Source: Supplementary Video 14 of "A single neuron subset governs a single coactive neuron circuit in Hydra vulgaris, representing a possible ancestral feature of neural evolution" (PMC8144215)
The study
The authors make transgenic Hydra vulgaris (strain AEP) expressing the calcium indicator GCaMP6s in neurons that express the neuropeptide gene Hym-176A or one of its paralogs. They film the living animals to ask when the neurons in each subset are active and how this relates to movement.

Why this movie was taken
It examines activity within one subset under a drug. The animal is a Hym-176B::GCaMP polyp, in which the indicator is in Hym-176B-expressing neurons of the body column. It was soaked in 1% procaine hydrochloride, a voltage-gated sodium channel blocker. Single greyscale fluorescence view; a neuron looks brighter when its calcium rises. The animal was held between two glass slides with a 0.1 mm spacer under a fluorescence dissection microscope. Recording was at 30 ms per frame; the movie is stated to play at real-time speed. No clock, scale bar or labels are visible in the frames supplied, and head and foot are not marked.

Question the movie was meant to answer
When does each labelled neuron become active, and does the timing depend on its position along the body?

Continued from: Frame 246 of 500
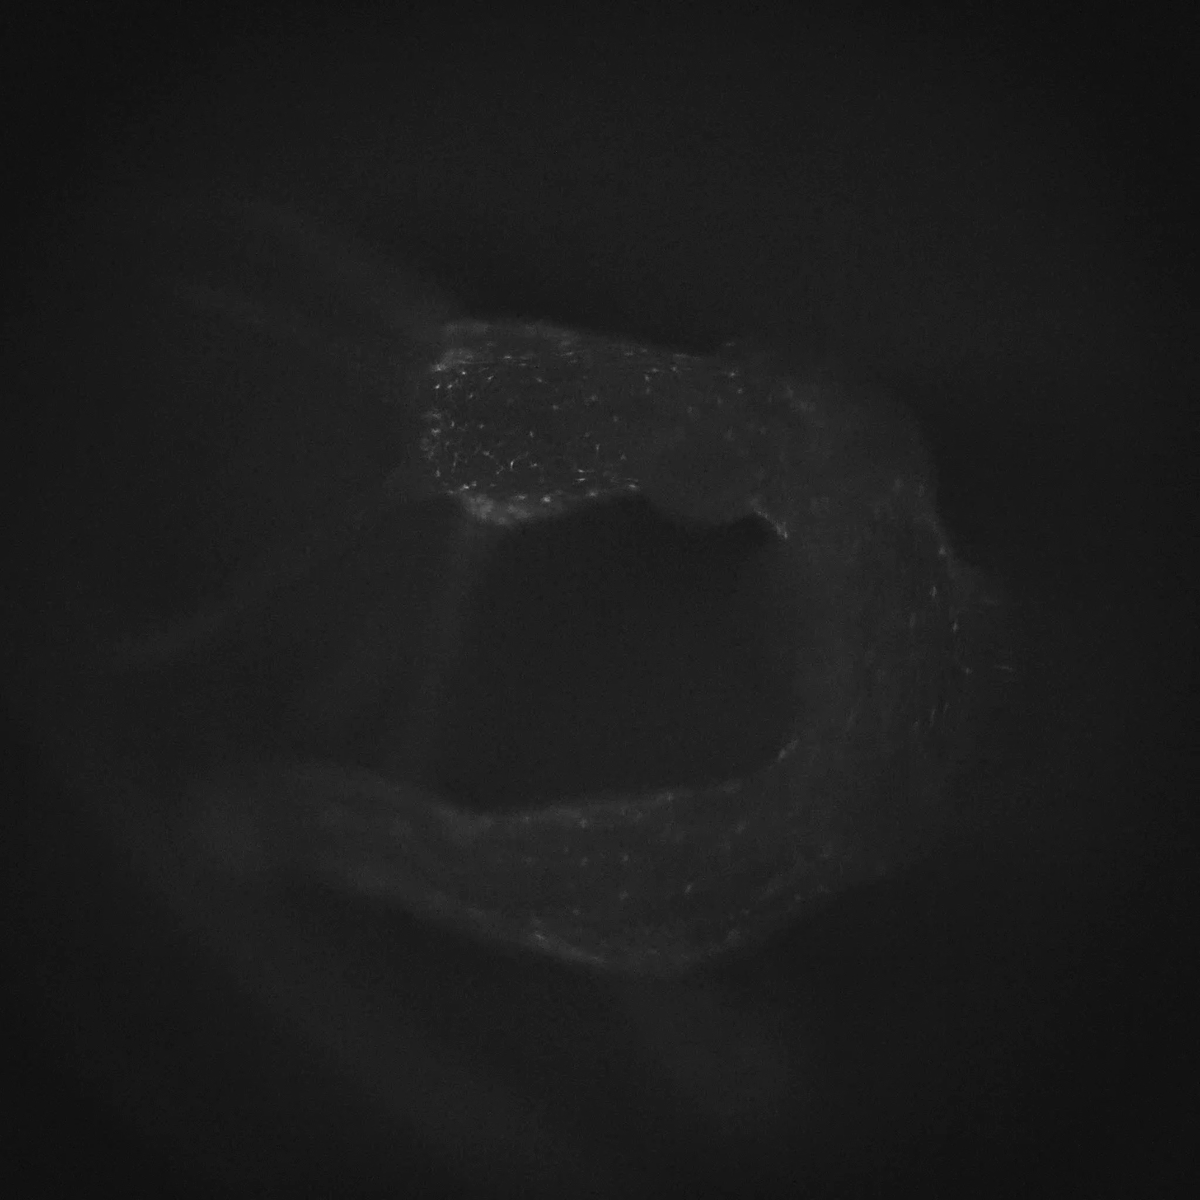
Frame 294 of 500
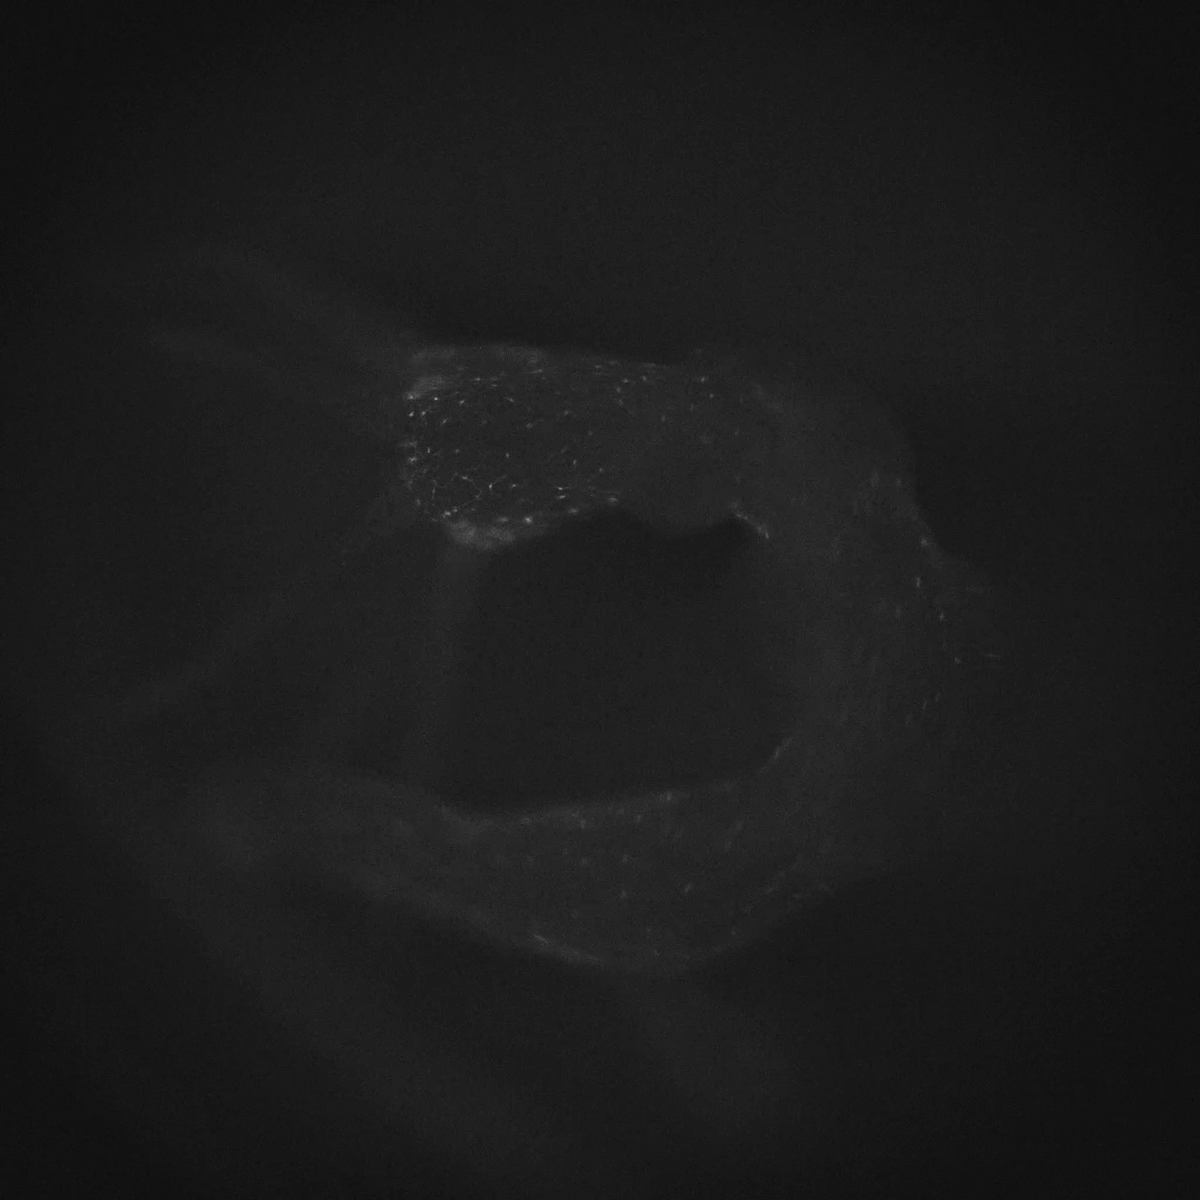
The Hym-176B neurons recover from the volley and stay between volleys for this 1.4 s. Signal declines gradually at the head end, around the bend and in the far limb alike, with no region rising. More short neurites stand out among the head-end neurons by the end, although overall calcium signal is falling, so this probably reflects sharper focus or a slight turn of the body wall rather than calcium entry.

The upper column swings inward by about four more degrees, with outer-bend neurons and head moving along one arc around the lower bend while far-limb neurons stay put. The spacing of neurons along the column holds, so it is pivoting, not contracting. The swing began to slow in this interval without any change in firing, which supports local epithelial tone or elastic recoil near the lower bend; unlabelled neurons could still contribute.

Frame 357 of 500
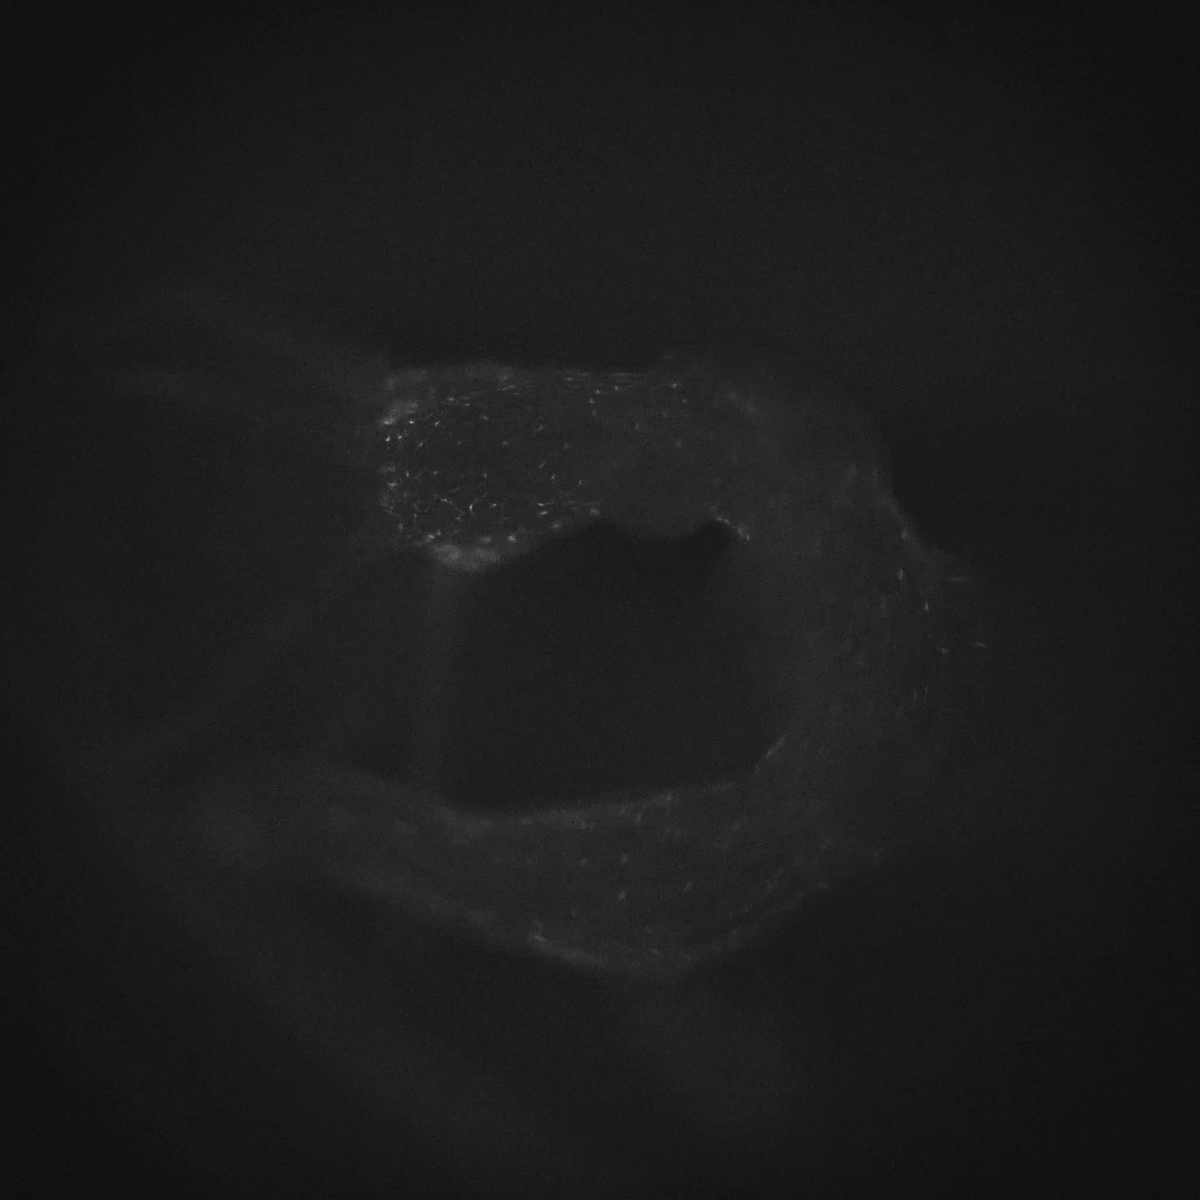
The Hym-176B neurons fire a fourth volley along the whole column. It begins at the head end near 9.2 s, where cells reach half their rise at about 9.3 s. The bend follows by about 0.1 s and the end of the far limb by about 0.25 s. Each region brightens by roughly 12 to 18% within a few tenths of a second, then fades slowly together with the others. The diffuse glow around the cells rises in step with them, as expected from out-of-focus neurons and scattered light, and the same head-to-foot order rules out a focus or lighting change as the main cause.

The interval since the previous volley is about 3.1 s, close to the one before, so the rhythm is regular. The upper column keeps swinging inward, now more slowly, while the far limb stays put and neurons keep their spacing. No longitudinal contraction follows. Procaine may have weakened the output to muscle, or single volleys at this rate may be too weak to shorten the body.

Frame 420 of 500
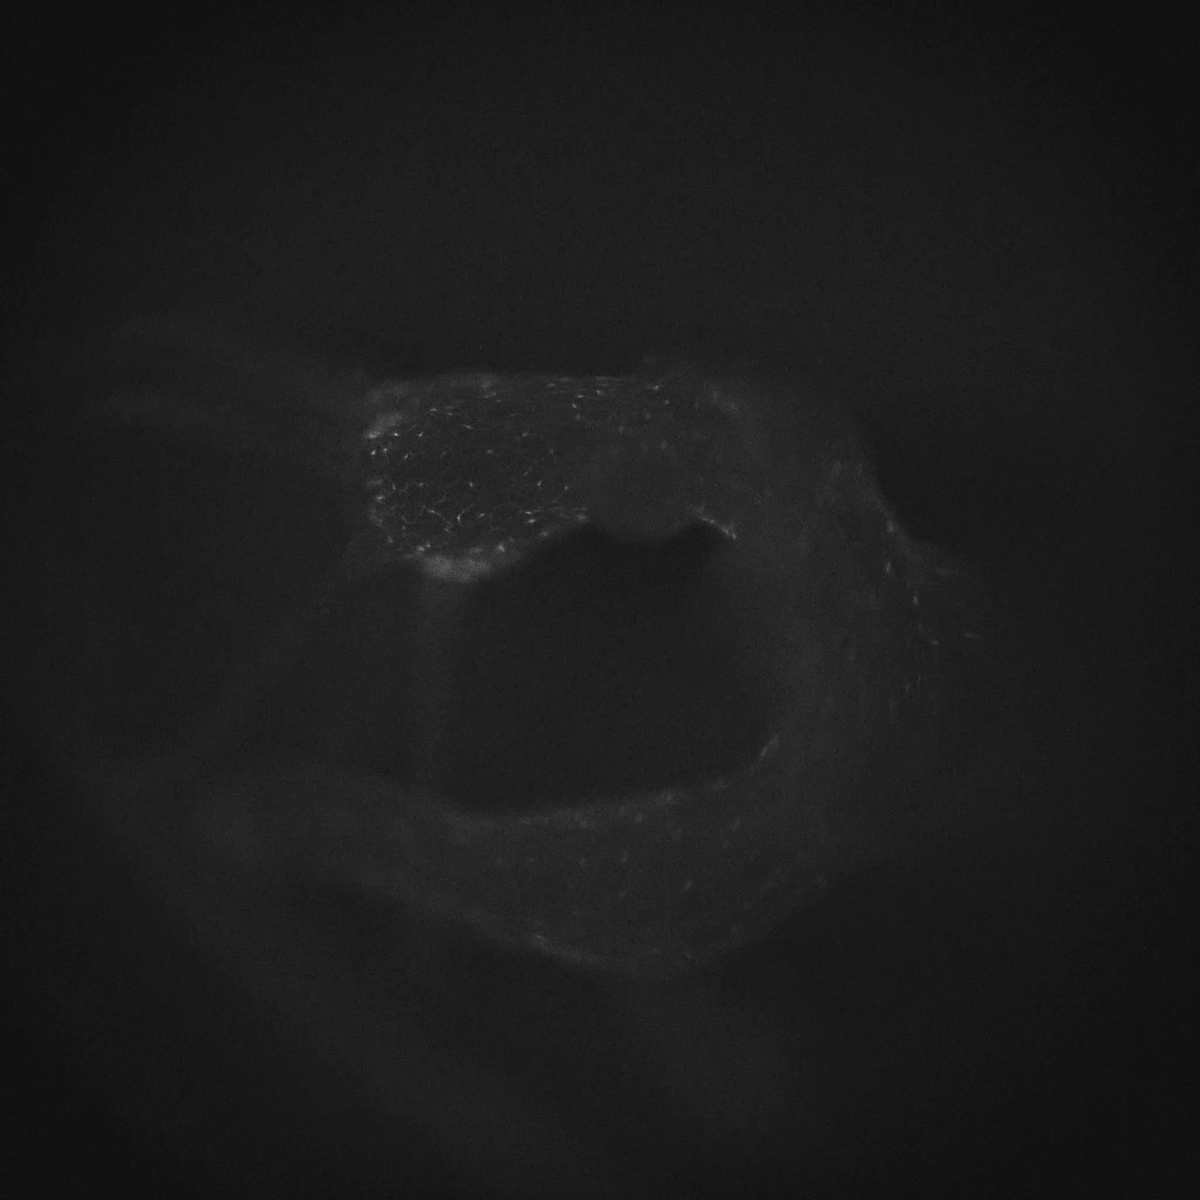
The Hym-176B neurons finish recovering and then begin another volley, caught here partway along the body. Signal fades everywhere until about 12.4 s. The head-end cells then rise to half their peak by about 12.5 s and the outer bend is rising by 12.6 s. Most of the far limb is only just starting at that moment, and its far end is still at its low point. So the interval ends with calcium high near the head and low near the foot, a direct view of the axial delay. Fine neurites joining the head-end cell bodies also stand out, which could be calcium entering the processes or sharper focus on the body wall.

The volley starts about 3.2 s after the last one, slightly later than the earlier spacings of 3.0 to 3.1 s. The upper column slows its inward swing and nearly stops by 12.5 s, while the far limb stays anchored. The swing ran through several volleys and was already ending before this one, so these neurons are unlikely to drive it, and no contraction has followed so far.

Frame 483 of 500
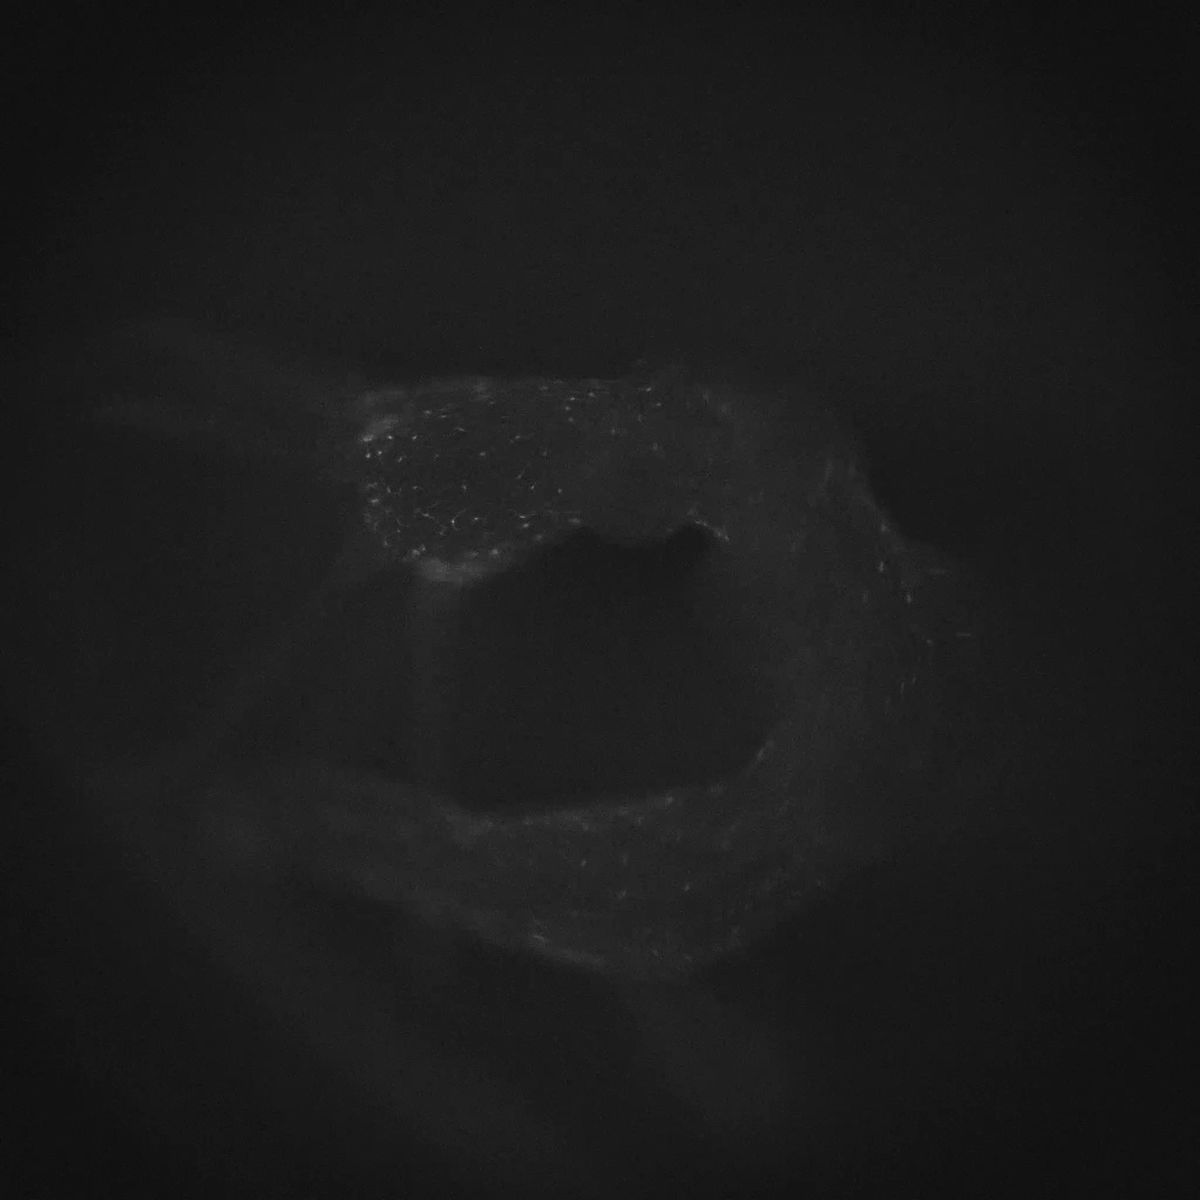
The Hym-176B volley reaches the far limb at the start of this interval, completing its sweep from the head. The head end is already near its peak, while far-limb cells pass half their rise at about 12.7 s and peak near 12.9 s, a quarter of a second behind the head. The far limb brightens by 15 to 18%, so the calcium rise is not confined to the head. Cells in all regions then fade together over the next 1.6 s, and the neurites that had linked the head-end cell bodies dim with them. The slow fall fits GCaMP6s decay, and because the somata stay sharp and move little, it is unlikely to be a focus change.

The upper column has stopped swinging and the far limb stays put. The spacing of neurons in the upper column shrinks by only about one percent, gradually, continuing a slow trend from before the volley. No contraction is locked to it, so under procaine this activity does not noticeably shorten the body.

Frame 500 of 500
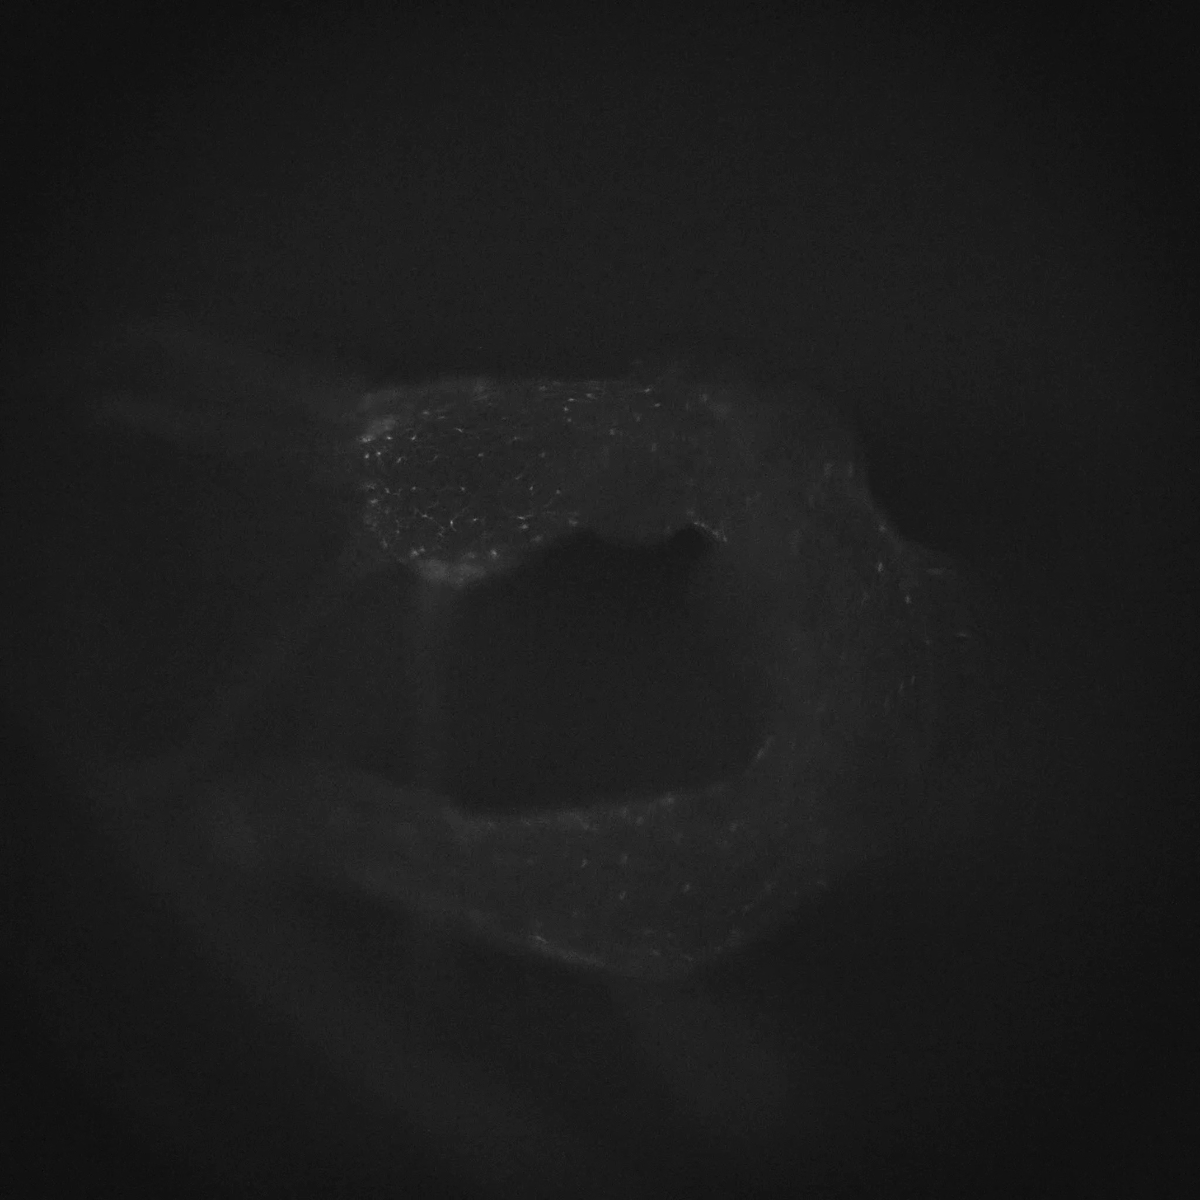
The Hym-176B neurons are still recovering when the recording ends at 15 s. Signal in the cell bodies along the whole column stays near the bottom of its fall, and no region begins a sustained rise. The faint return of neurites at the head end after 14.7 s comes with no matching increase in the cell bodies, and the picture itself sharpens at that moment after a brief softening, so it is not evidence of firing. The last volley began 2.5 s earlier and the spacing has been about 3.0 to 3.2 s, so a pause here is expected.

The column neither shortens nor bends noticeably. Across the recording this subset fired repeatedly, head end first and far limb about a quarter-second later, without driving a visible contraction. That some calcium signalling persists in procaine suggests residual sodium channel activity or direct calcium entry, but this movie cannot tell which.

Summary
Hydra's nerve net lies within a muscular epithelial tube, and here Hym-176B neurons of the body column report their calcium through GCaMP6s while procaine should weaken sodium-dependent spikes. The subset nevertheless fires rhythmically. Five volleys occur in 15 s, one as the recording opens and others beginning near 3.0, 6.0, 9.2 and 12.4 s. Each involves the whole column, raises the local signal by roughly 12 to 18%, and fades to half in about 1.1 s. In the four well-recorded volleys the probable head end, marked by tentacle-like processes, brightens first and the end of the far limb follows about a quarter of a second later. The field outside the animal stays constant, so this is not a change in light. The upper column swings inward by about 27 degrees, mainly from 2 to 12.5 s, then stops, while the far limb stays anchored. The swing is not paced by the volleys. Spacing along the column changes by only a percent or two, gradually, and no contraction follows any volley.

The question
The neurons are active together in repeated volleys about 3 s apart, and their timing does depend on position. Head-end cells reach half their rise at about frames 103, 204, 309 and 417, the bend about 2 to 4 frames later, and the end of the far limb 7 to 8 frames later (0.22 to 0.24 s), at about frames 111, 211, 317 and 425. Half-rise times of the individual neurons increase steadily along the body, and the order is the same each time. Frame 420 catches one volley with the head and bend bright and the end of the far limb still dark. The first volley seems to follow the same order, but its opening frames are too coarsely encoded to time. To the eye the delay is easy to miss, so the subset looks nearly synchronous. In the study's untreated Hym-176B animal (Supplementary Video 7) the lag along the visible column was no more than about two frames and had no consistent direction. That suggests procaine slows conduction and so exposes the order, but the two animals differ in posture, magnification and possibly frame rate, so this is a comparison rather than proof.

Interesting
First, the delay suggests that activity starts at or near the head and conducts cell to cell toward the foot. A pacemaker at the head, faster local excitability there, or input from unlabelled neurons could each explain it. Confidence is high for the order and low for the cause; cutting the column, or recording at higher speed with dose steps and washout, would separate these. Other work also gives the oral region a leading role in coordinating contractions (PMC8324302), whereas a pacemaker in the peduncle has been proposed too (PMC3882753).

Second, the intervals between volleys lengthen slightly, from about 3.0 to 3.1 to 3.2 s. This could be a drug effect building up or ordinary variation. Confidence is moderate for the measurement and low for the meaning; a longer recording would test it.

Third, the volleys do not shorten the body. Hym-176 paralogs mark neuron types of the contraction burst circuit (PMC11452936), and in the study's untreated Hym-176B animal (Supplementary Video 15) repeated volleys accompany marked shortening. Procaine may therefore uncouple firing from muscle, perhaps by weakening spikes at the nerve-muscle step or in the epithelium. Confidence is moderate that coupling is lost and low for where; imaging epithelial and neuronal calcium together in the drug would tell.

